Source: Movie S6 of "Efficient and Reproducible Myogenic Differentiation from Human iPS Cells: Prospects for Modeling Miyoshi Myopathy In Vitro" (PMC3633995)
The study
The authors put a doxycycline-inducible MYOD1 transgene into hiPSCs to turn them into muscle cells, and use cells from a patient with Miyoshi myopathy, a muscle disease caused by DYSFERLIN mutations, to study how the muscle membrane responds to injury.

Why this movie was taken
It is the non-disease control in the membrane injury assay (in the matching figure, clone B7 #9, with no added DYSFERLIN); other movies show patient cells with and without added DYSFERLIN. Differentiated myofibers are bathed in FM1-43 (green), a dye that fluoresces when it binds membrane and can enter a cell through a broken surface membrane. A two-photon laser damages the surface membrane at one point, marked by the red circle. Single panel, laser-scanning microscope. The printed clock runs from 0.0 to 293.9 s; the methods state imaging began 20 s before irradiation, with images at 10 s intervals, which may not match this file. Scale bar 20 µm.

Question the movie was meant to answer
After the laser injury, does the green dye signal in the myofiber change, and if so where, when and how far?

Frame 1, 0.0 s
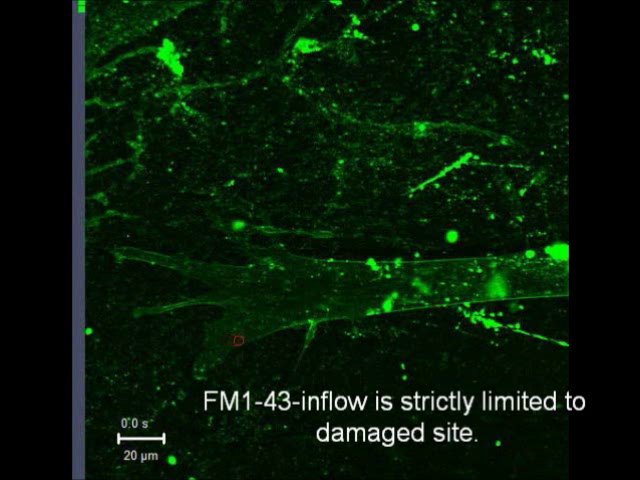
The cell under test is a myofiber derived from non-disease hiPSCs by MYOD1 induction. Its broad body, about 20–25 µm across, splays at one end into several tapering processes, probably attachments to the dish. Its plasma membrane, the sarcolemma, keeps millimolar external calcium out of a cytoplasm held near 100 nM. FM1-43 inserts into the outer leaflet and fluoresces there, but its charged head keeps it from crossing an intact bilayer.

A laser hole would let in both calcium and dye, and the dye would then light up the internal membranes it reaches. In other muscle work, the calcium influx triggers repair: dysferlin, with annexins and MG53, helps bring membrane to the breach, and human myotubes reseal a micrometre-sized laser wound in about 80 s (PMC7409186). Dye spread therefore reports how long and how widely the barrier stays open. This control should have working dysferlin.

For now the sarcolemma appears intact. FM1-43 traces thin lines along the fiber's edges and processes, while the interior is only faintly labelled, and the targeted margin, near the splayed end, shows no local accumulation. Brighter clumps on and around the fiber are probably debris or dead cells that bind dye freely, so they serve as a pre-injury baseline. The caption gives the authors' conclusion, which this frame cannot yet test.

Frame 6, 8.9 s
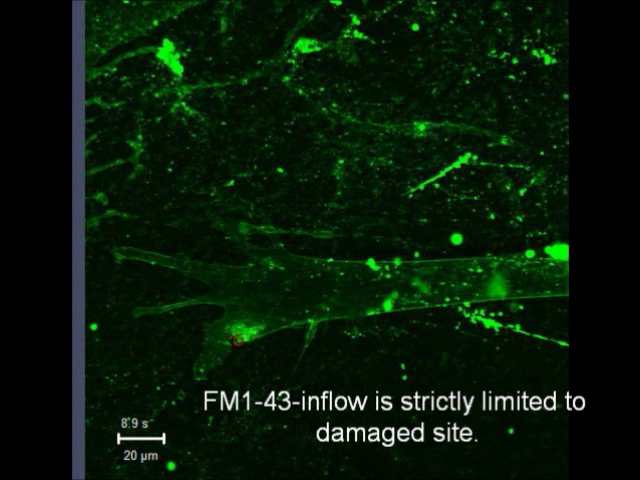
The myofiber's sarcolemma has been breached, and FM1-43 is now labelling membrane inside the cell. By 8.9 s a grainy bright patch, roughly 15–18 µm long and 10 µm deep, has appeared at the targeted margin. It reaches from the lesion into the fiber well beyond the marked circle, so laser scarring alone is unlikely to explain it. Dye entering through the hole has probably bound nearby reticulum and vesicle membranes, and that binding would itself slow its spread.

The rest of the fiber body keeps its faint interior and thin, continuous edges, so the barrier loss is local so far. Calcium presumably enters by the same route and could already be recruiting dysferlin-dependent repair, but neither is labelled here. One post-injury image cannot show whether the hole has sealed: continued growth of the patch would mean dye is still entering, while a plateau would suggest closure. The injury fell between 0.0 and 8.9 s on this clock, so the stated 20 s baseline is not represented here.

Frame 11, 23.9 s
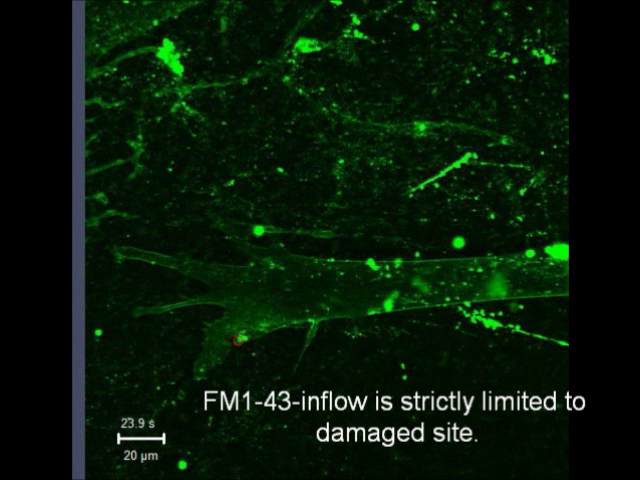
The myofiber's dye signal has lost its bright core but spread a little further as haze, so dye is redistributing rather than accumulating at the lesion. By 23.9 s the grainy patch has mostly faded, leaving a compact spot about 5–6 µm across at the targeted margin. A fainter labelled streak remains on the same margin about 11 µm away, toward the fiber body. The cytoplasm roughly 10–18 µm from the lesion is slightly brighter than at 8.9 s, while the body 25 µm away has not changed.

FM1-43 binds membrane reversibly, so once inflow slows, the dye can leave the first membranes it labelled and dilute into the cell; fading at the core together with a wider haze fits this. Bleaching or a focus shift could add to the fading but would not explain the wider haze.

My earlier choice between growth and plateau was therefore too simple, and binding did not hold the dye in place as I suggested. Early resealing is plausible, but some slow entry remains possible. The residual spot may be vesicle membrane gathered at the breach or simply damaged membrane. The distant fiber body and its edges look unchanged, so the barrier loss remains local.

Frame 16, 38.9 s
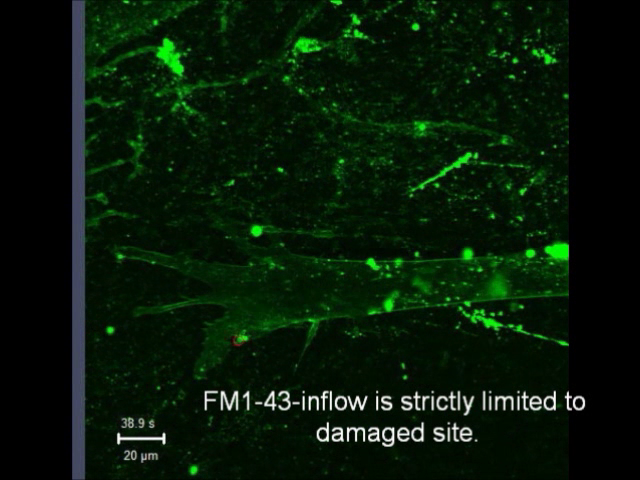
The myofiber's injury signal is still retreating, but more slowly. Between 23.9 and 38.9 s, the compact FM1-43 spot at the targeted margin stays as bright at its peak and becomes slightly smaller. The haze in the neighbouring cytoplasm fades instead of advancing, and the streak farther along the margin weakens. A hole still passing much dye should have kept labelling fresh internal membrane, so the main inflow probably ended before 23.9 s, in line with early resealing. A small leak balanced by dilution into the large cytoplasm is possible, and this dye does not show calcium or repair proteins.

The spot's persistence suggests dye held in membrane that stays at the lesion, perhaps a repair patch or laser-damaged debris. The sarcolemma elsewhere remains thinly and evenly outlined, arguing against a strong focus shift or general bleaching over this interval. The bright sphere now at the fiber's opposite margin drifted in from outside, so it is not a second site of entry.

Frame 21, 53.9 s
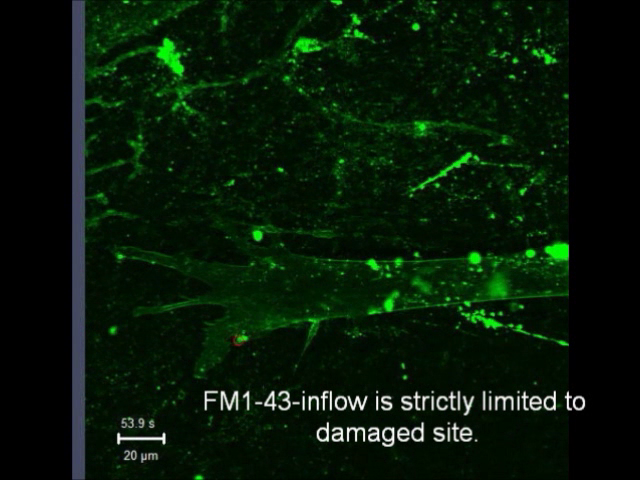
The myofiber holds its barrier while the injury signal keeps ebbing: from 38.9 to 53.9 s, the FM1-43 spot at the lesion shrinks slightly, the haze around it fades further, and no front of dye moves into the fiber body or the nearby processes. The signal has fallen for about 30 s with dye presumably still in the bath, which strengthens the case that the sarcolemma had largely resealed by 23.9 s. A sustained balance between leak and dilution becomes less likely, because continued entry should gradually brighten the interior, though a very small leak could still escape detection. In other work, laser-wounded dysferlin-deficient human myotubes failed to restore membrane integrity over 280 s (PMC3274833), so the later frames remain the stronger test.

The lasting spot fits dye held in membrane at the lesion, but cannot distinguish a repair patch from damaged remnants. The sphere at the opposite margin has drifted about 3 µm further, confirming that it is loose material.

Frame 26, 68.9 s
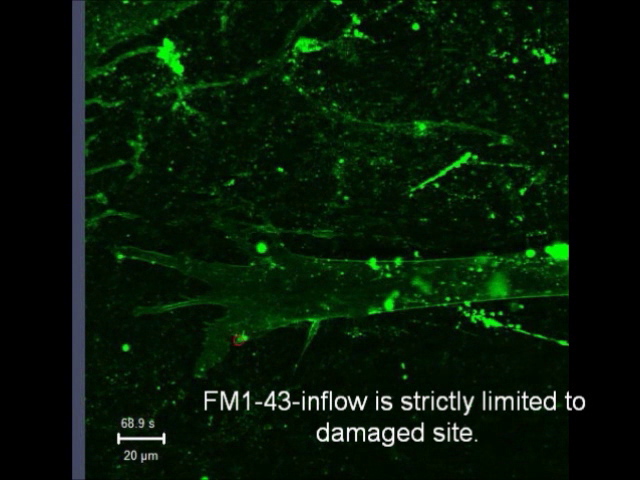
The myofiber keeps its barrier through another 15 s. At 68.9 s the FM1-43 spot at the lesion is still compact and marginally smaller. The cytoplasm beside it has not brightened, and the dye has not advanced into the fiber body or nearby processes. The retreat of the signal has now nearly levelled off. With no regrowth for about 45 s, a sarcolemma resealed by 23.9 s is further favoured over a continuing leak, although a very slow one could still go unseen.

Local exhaustion of dye outside the wound is an unlikely explanation: loose spheres beside the fiber drifted roughly 6–10 µm, so the bath is probably moving and resupplying dye. The sphere at the opposite margin has faded to a faint blur about 3 µm farther on, over the fiber, as it would on leaving the focal plane. The sarcolemma there remains a continuous thin line, consistent with loose material rather than a second wound. The retained spot still cannot tell a repair patch from damaged membrane.

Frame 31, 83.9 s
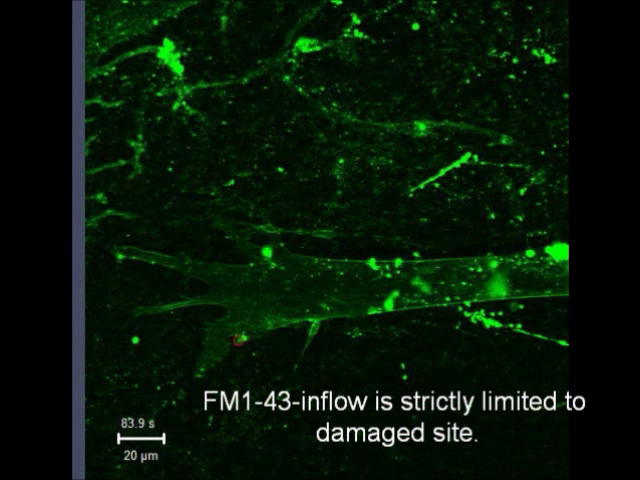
The myofiber shows no new spread of dye from its wound: from 68.9 to 83.9 s, the FM1-43 spot at the injured margin stays compact, with at most a slight dimming, and the neighbouring cytoplasm and processes stay faint. The signal has stayed at or below its 23.9 s level for about 60 s, so resealing by then remains the best explanation. Each further interval without spread lowers the upper limit on any remaining leak, but cannot rule out a very slow one.

One small change appears elsewhere: a faint point of label has brightened on the same margin about 13 µm from the lesion, where the streak seen at 23.9 s had faded. It is too weak to interpret yet.

The lasting spot suggests that some labelled membrane is held at the lesion and exchanges dye slowly with its surroundings, perhaps fused repair vesicles or laser-damaged remnants. The fiber keeps its overall shape, with no strong contraction of the kind a large, sustained calcium entry might provoke. Calcium itself is not measured here.

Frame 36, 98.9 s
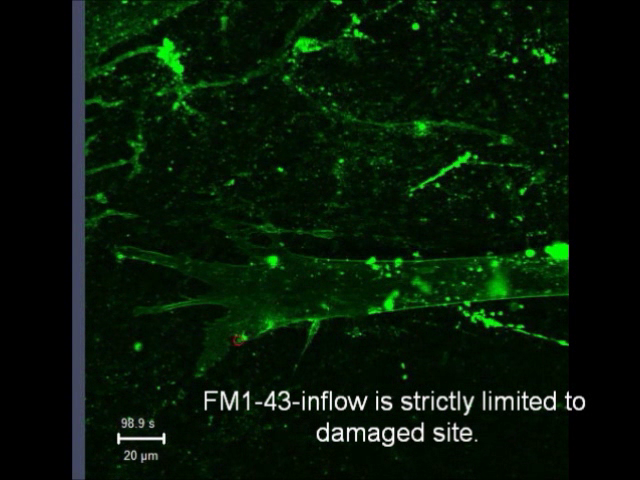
The myofiber now shows a second, local change in its membrane. By 98.9 s, the faint point seen at 83.9 s has become a bright FM1-43 patch about 5 µm across, on the same margin about 13 µm from the lesion toward the fiber body. The edge between the two is more sharply outlined, and the cytoplasm within a few micrometres of the patch has brightened slightly. The patch lies close to where dye lingered at 23.9 s, so this stretch of margin may have been weakened by the first injury. The lesion spot itself stays compact and the cytoplasm around it stays faint, so this does not look like a dye front spreading from the original hole.

A small new breach beside the wound, local membrane uptake, or a fold or ruffle that stacks labelled surface membrane could each produce it. Settling debris is less likely, because the label grew in place from a faint point while the tracked spheres nearby drifted 3–5 µm. Further spread into the cytoplasm would favour a leak, and a sharp, unchanging patch would favour a fold. The margin is no longer quiet, even though the original wound still behaves as resealed.

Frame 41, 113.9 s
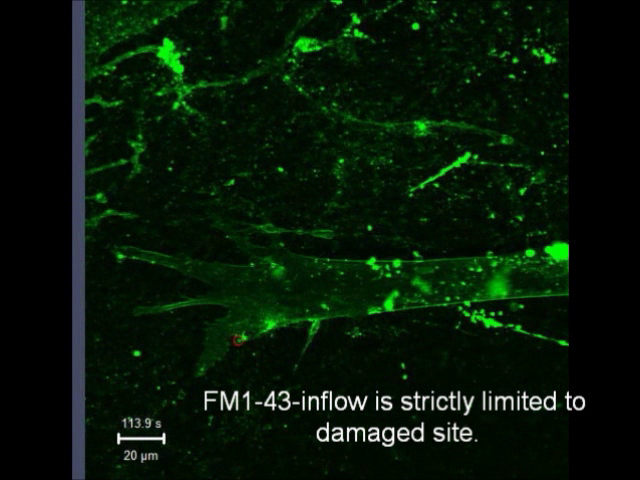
The myofiber's second labelled site is growing. Between 98.9 and 113.9 s, the FM1-43 patch about 13 µm from the lesion roughly doubles in area to about 30 µm² and reaches some 8 µm along the margin. A weak haze now grades away from it for several micrometres into the cytoplasm. Growth with a graded haze resembles the first patch on a smaller, slower scale, so a small secondary entry of dye, or membrane uptake at a strained margin, becomes more plausible than debris. A mound of folded surface membrane partly out of focus could also look this way, and a single focal plane cannot separate them.

The original lesion spot is unchanged, so the sarcolemma there has probably stayed sealed for about 90 s.

At the opposite margin, a bright sphere has shifted about 5 µm to overlie the fiber and become dim and blurred. It is probably loose material leaving the focal plane, because the cytoplasm around it does not brighten and the nearby edge stays continuous.

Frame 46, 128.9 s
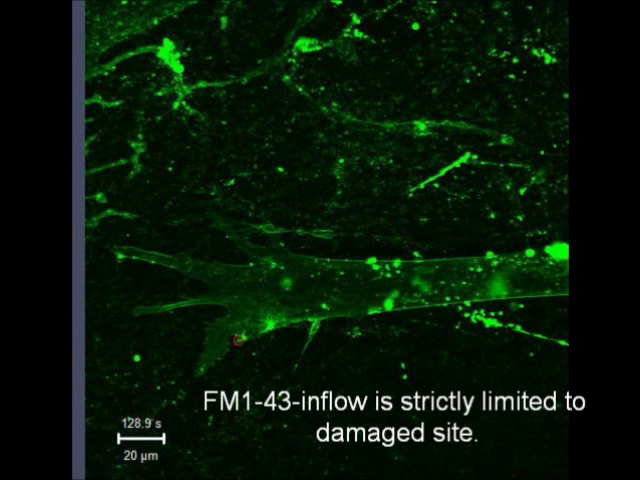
The myofiber's second labelled site grows further. At 128.9 s the FM1-43 patch covers about 37 µm², stretches some 10 µm along the margin with short spikes, and has a haze grading roughly 10 µm into the cytoplasm. Growth continued over 30 s favours slow local dye entry or membrane uptake over a static fold or stuck debris, although a fold rising through the focal plane is not excluded. The lesion spot stays compact, so the original wound still behaves as resealed about 105 s after the early patch faded.

The foot, the other processes and some neighbouring cells also brighten slightly in this interval. A change this general cannot all come from the wounded fiber's leak; a small focus shift or slow dye loading fits better.

The dim sphere over the fiber has moved about 6 µm further across it and looks slightly more compact, so it has not simply left the focal plane as I suggested. It leaves no labelled trail in the cytoplasm, so it is probably debris drifting above the sarcolemma. An internal vesicle is less likely, since something several micrometres wide would rarely travel so fast.

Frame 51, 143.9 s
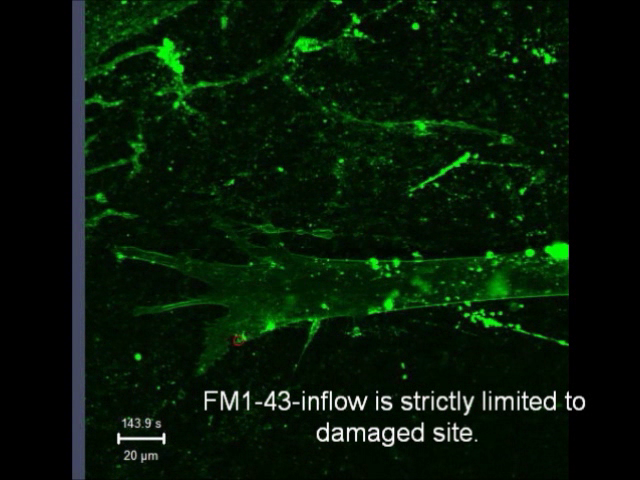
The myofiber's second labelled site has stopped growing and begun to contract. From 128.9 to 143.9 s, the FM1-43 patch shrinks from about 37 to 27 µm² and the haze closest to it weakens. This repeats the rise and retreat of the first patch more slowly, as expected if a small second leak closed and its dye diluted. Membrane that had folded and then flattened could do the same. The lesion spot stays compact, and the original wound has now behaved as resealed for about 120 s.

One change could be mistaken for a leak: a weak haze now lies over the fiber about 14 µm from the second patch. It continues the path of the drifting sphere, roughly 8 µm beyond its last position, and the sphere itself is gone. The haze is therefore probably the same debris, now out of focus above the sarcolemma, rather than dye spreading inside. Dye entering at the margin should instead form a gradient reaching back to its source.

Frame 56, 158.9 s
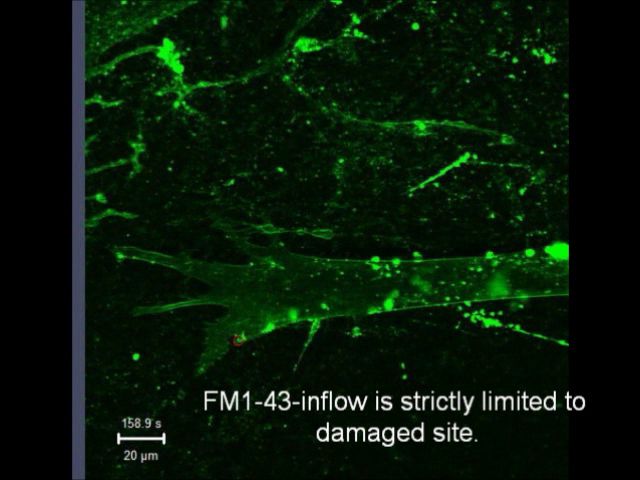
The myofiber keeps its original wound closed: between 143.9 and 158.9 s the FM1-43 spot at the lesion does not grow, so the barrier there has now behaved as resealed for about 135 s. The second patch contracts slightly and lies flatter along the margin, and the haze beside it keeps fading.

The haze over the fiber has been replaced by a compact bright spot 4–5 µm across. It lies about 6 µm farther on, nearer the wounded margin, and roughly 11–12 µm from the second patch. Dye spreading inside the fiber would broaden and dilute, not gather into a compact body, so this is probably the drifting sphere coming back into focus as it passes the fiber's edge. Local membrane uptake or a small new breach could also make a spot, but no gradient surrounds it.

The second patch had a different history: it grew in place from a faint point with a graded haze and then shrank, which debris landing and sticking would not easily explain. Slow dye entry, local membrane uptake or a fold remain the candidates.

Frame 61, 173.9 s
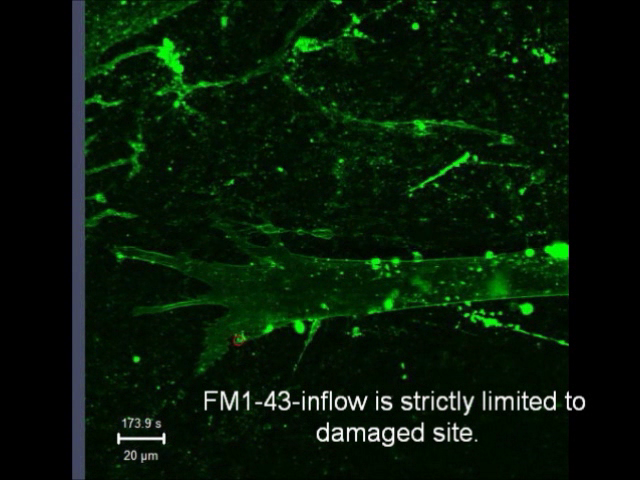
The myofiber's original wound still behaves as sealed: from 158.9 to 173.9 s the FM1-43 spot at the lesion stays compact, now about 150 s after the early patch faded. The second patch contracts to about 17 µm² and most of the haze beside it has gone, so whatever labelled the cytoplasm there is no longer doing so strongly. This fits closure of a small second leak, though a fold that settled back remains possible.

The bright body seen over the fiber has moved about 5 µm to the wounded margin, where it straddles or lies just outside the sarcolemma, sharper and brighter than before. Having apparently crossed the whole fiber width without leaving labelled cytoplasm, it is most likely loose debris that passed over the cell. A surface bleb could look similar at this single time point, but would not explain the earlier path. Another sphere has come into focus outside the same margin farther along the fiber, about 6 µm from a faint blur on that edge at 158.9 s. It was probably carried over the fiber in the same way, perhaps being the sphere lost from the opposite margin at 68.9 s.

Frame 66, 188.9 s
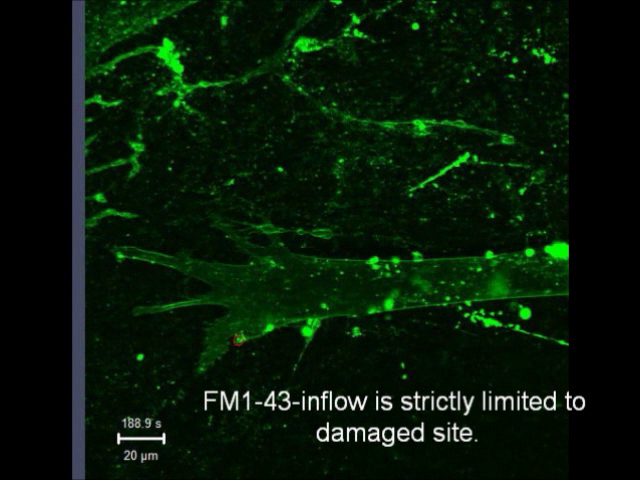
The myofiber still confines the injury. From 173.9 to 188.9 s the FM1-43 spot at the lesion remains compact and sends no front of haze into the neighbouring cytoplasm, so the original wound has behaved as resealed for about 165 s. The second patch stays put and shrinks slightly further.

The bright body that was at the wounded margin has moved about 4 µm outward and along the fiber. It now lies outside the main sarcolemma, against or over the thin process beside it. The margin it left shows no labelled scar or new haze. A surface bleb, which I left open at 173.9 s, is therefore less likely unless it pinched off; loose debris explains the whole path better, and another sphere in the bath also shifted by about 2 µm.

A separate change is building in uninjured neighbours: swellings along a thin process more than 100 µm from the wound have become brighter and more distinct, and one now shows a rounded outline with a dark centre. Such beading suggests membrane or cytoskeletal stress shared across the dish, perhaps osmotic or caused by dye and light, and not a response confined to the wounded fiber.

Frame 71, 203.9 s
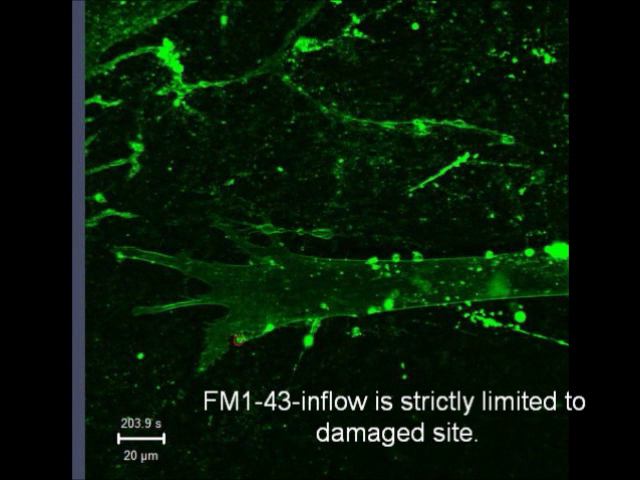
The myofiber still holds its barrier. From 188.9 to 203.9 s, the FM1-43 spot at the lesion stays compact, now about 180 s after the early patch faded, and the second patch neither moves nor spreads. The cytoplasm and foot beside the wound have become slightly brighter than around 83.9 s, but the fiber's other processes and neighbouring cells have brightened too. Slow dye loading or a focus shift therefore explains this at least as well as a leak, and lasting closure remains the best reading.

The bright body outside the fiber has moved another 4–5 µm away from the sarcolemma, along or over the thin process. The margin behind it remains continuous with no new haze, which further favours loose debris; another sphere outside the same margin also shifted by 2–3 µm.

Membrane shape is changing well away from the wound. The neighbours' beads are sharper still, and on the fiber's own opposite margin, more than 80 µm from the lesion, a tag of labelled membrane has filled out into a hollow dome about 4 µm tall. It is probably a bleb, and its dark interior argues against dye entering there.

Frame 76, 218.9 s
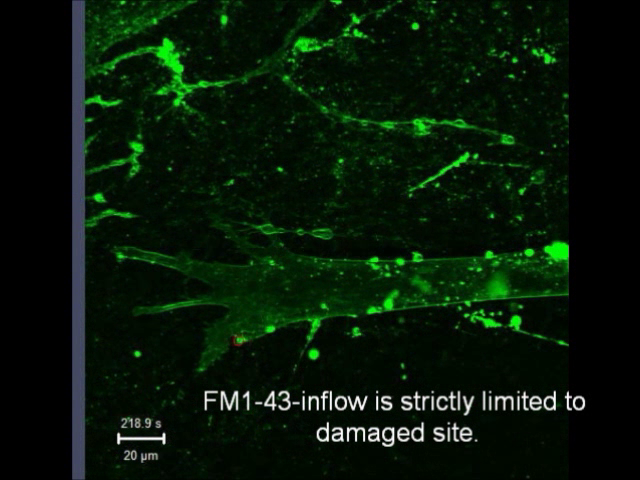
The myofiber's wound stays closed: between 203.9 and 218.9 s the FM1-43 spot at the lesion keeps its size, and no front of haze enters the nearby cytoplasm or processes. The foot is modestly brighter than at 83.9 s, as are the other processes, so about 195 s after the early patch faded a resealed sarcolemma still fits best, with a very slow leak the main remaining exception. The second patch has become more compact, now under 5 µm long.

The bright body outside the fiber has moved about 6 µm farther and now lies clear of the thin process, round and with no visible tether. The process keeps its shape, so the body was not part of it; free debris carried by the bath remains the best reading. Another sphere outside the same margin has shifted about 3 µm.

A diffuse glow over the fiber body, more than 100 µm from the lesion, is slightly brighter. It was already present, and the faint cytoplasm between it and the wound shows no dye path, so it is probably out-of-focus material rather than inflow.

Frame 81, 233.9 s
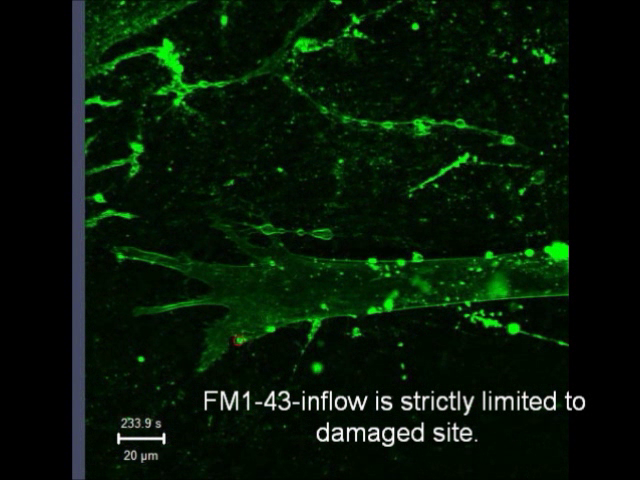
The myofiber's resealed margin holds: from 218.9 to 233.9 s the FM1-43 spot at the lesion and the second patch keep their places and sizes, about 210 s after the early patch faded. The foot and nearby cytoplasm brighten very slightly, in step with the fiber's other processes and its neighbours, so this is not specific evidence of a leak. The glow deep in the fiber body has stopped brightening, which weakens any reading of it as slow inflow.

The bright body that left the wounded margin has moved about 6 µm farther and become dimmer and blurred, probably as it leaves the focal plane. Two other spheres moved about 3–4 µm, as expected of loose debris in a moving bath.

The thin processes of uninjured neighbours, well away from the wound, have rounded further into rings with dark centres, like beads on a string. They have developed gradually for roughly 100 s and in separate cells, so a brief focus change is an unlikely cause on its own. In other cells, such beading follows osmotic or cytoskeletal stress; nothing links it to the laser injury.

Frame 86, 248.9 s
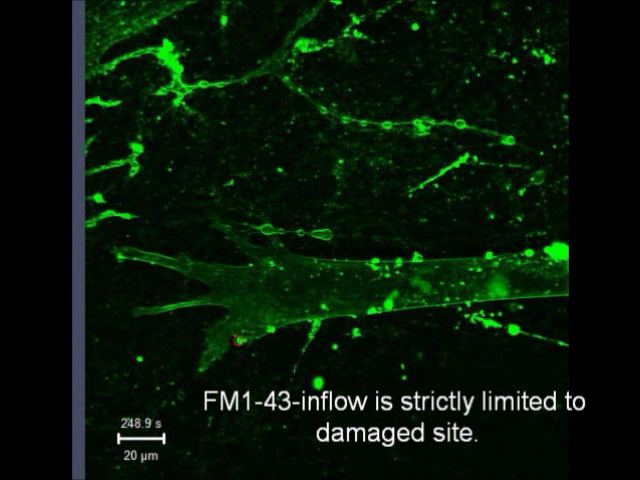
The myofiber keeps its wound closed: from 233.9 to 248.9 s the FM1-43 spot at the lesion stays compact and the second patch stays in place, about 225 s after the early patch faded. The cytoplasm and foot beside them creep up slightly in brightness along with the other processes and neighbours, with no front from the wound. The glow deep in the fiber body is steady, so it still gives no sign of slow inflow.

The body that left the wounded margin has moved another 6–7 µm outward and become sharp and bright again, so its dimming at 233.9 s was only a temporary loss of focus. A smaller sphere has come into focus outside the same margin, probably loose material.

On the opposite margin, two labelled beads have each shifted about 1 µm, toward each other, beside the hollow dome. Opposite movements are hard to explain by bath flow alone; they may be tethered particles or small blebs rocking on the membrane. The sarcolemma beneath them stays continuous, with no haze inside, so this is not a new breach. In the neighbouring cells the rings along the thin processes remain and are slightly clearer.

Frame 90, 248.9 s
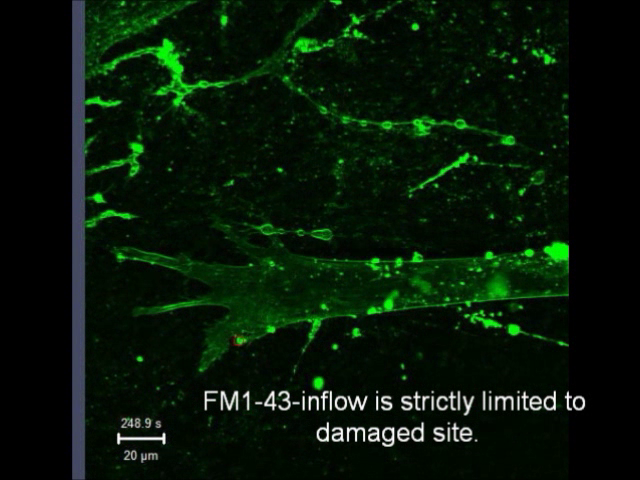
No biological time has passed for the myofiber: the printed clock still reads 248.9 s, and the lesion spot, the second patch and even the freely drifting bodies in the bath are exactly where they were. This is the same image held on screen, so it should not count as further evidence that the sarcolemma stayed sealed. The test of closure still stands at about 225 s after the early patch faded.

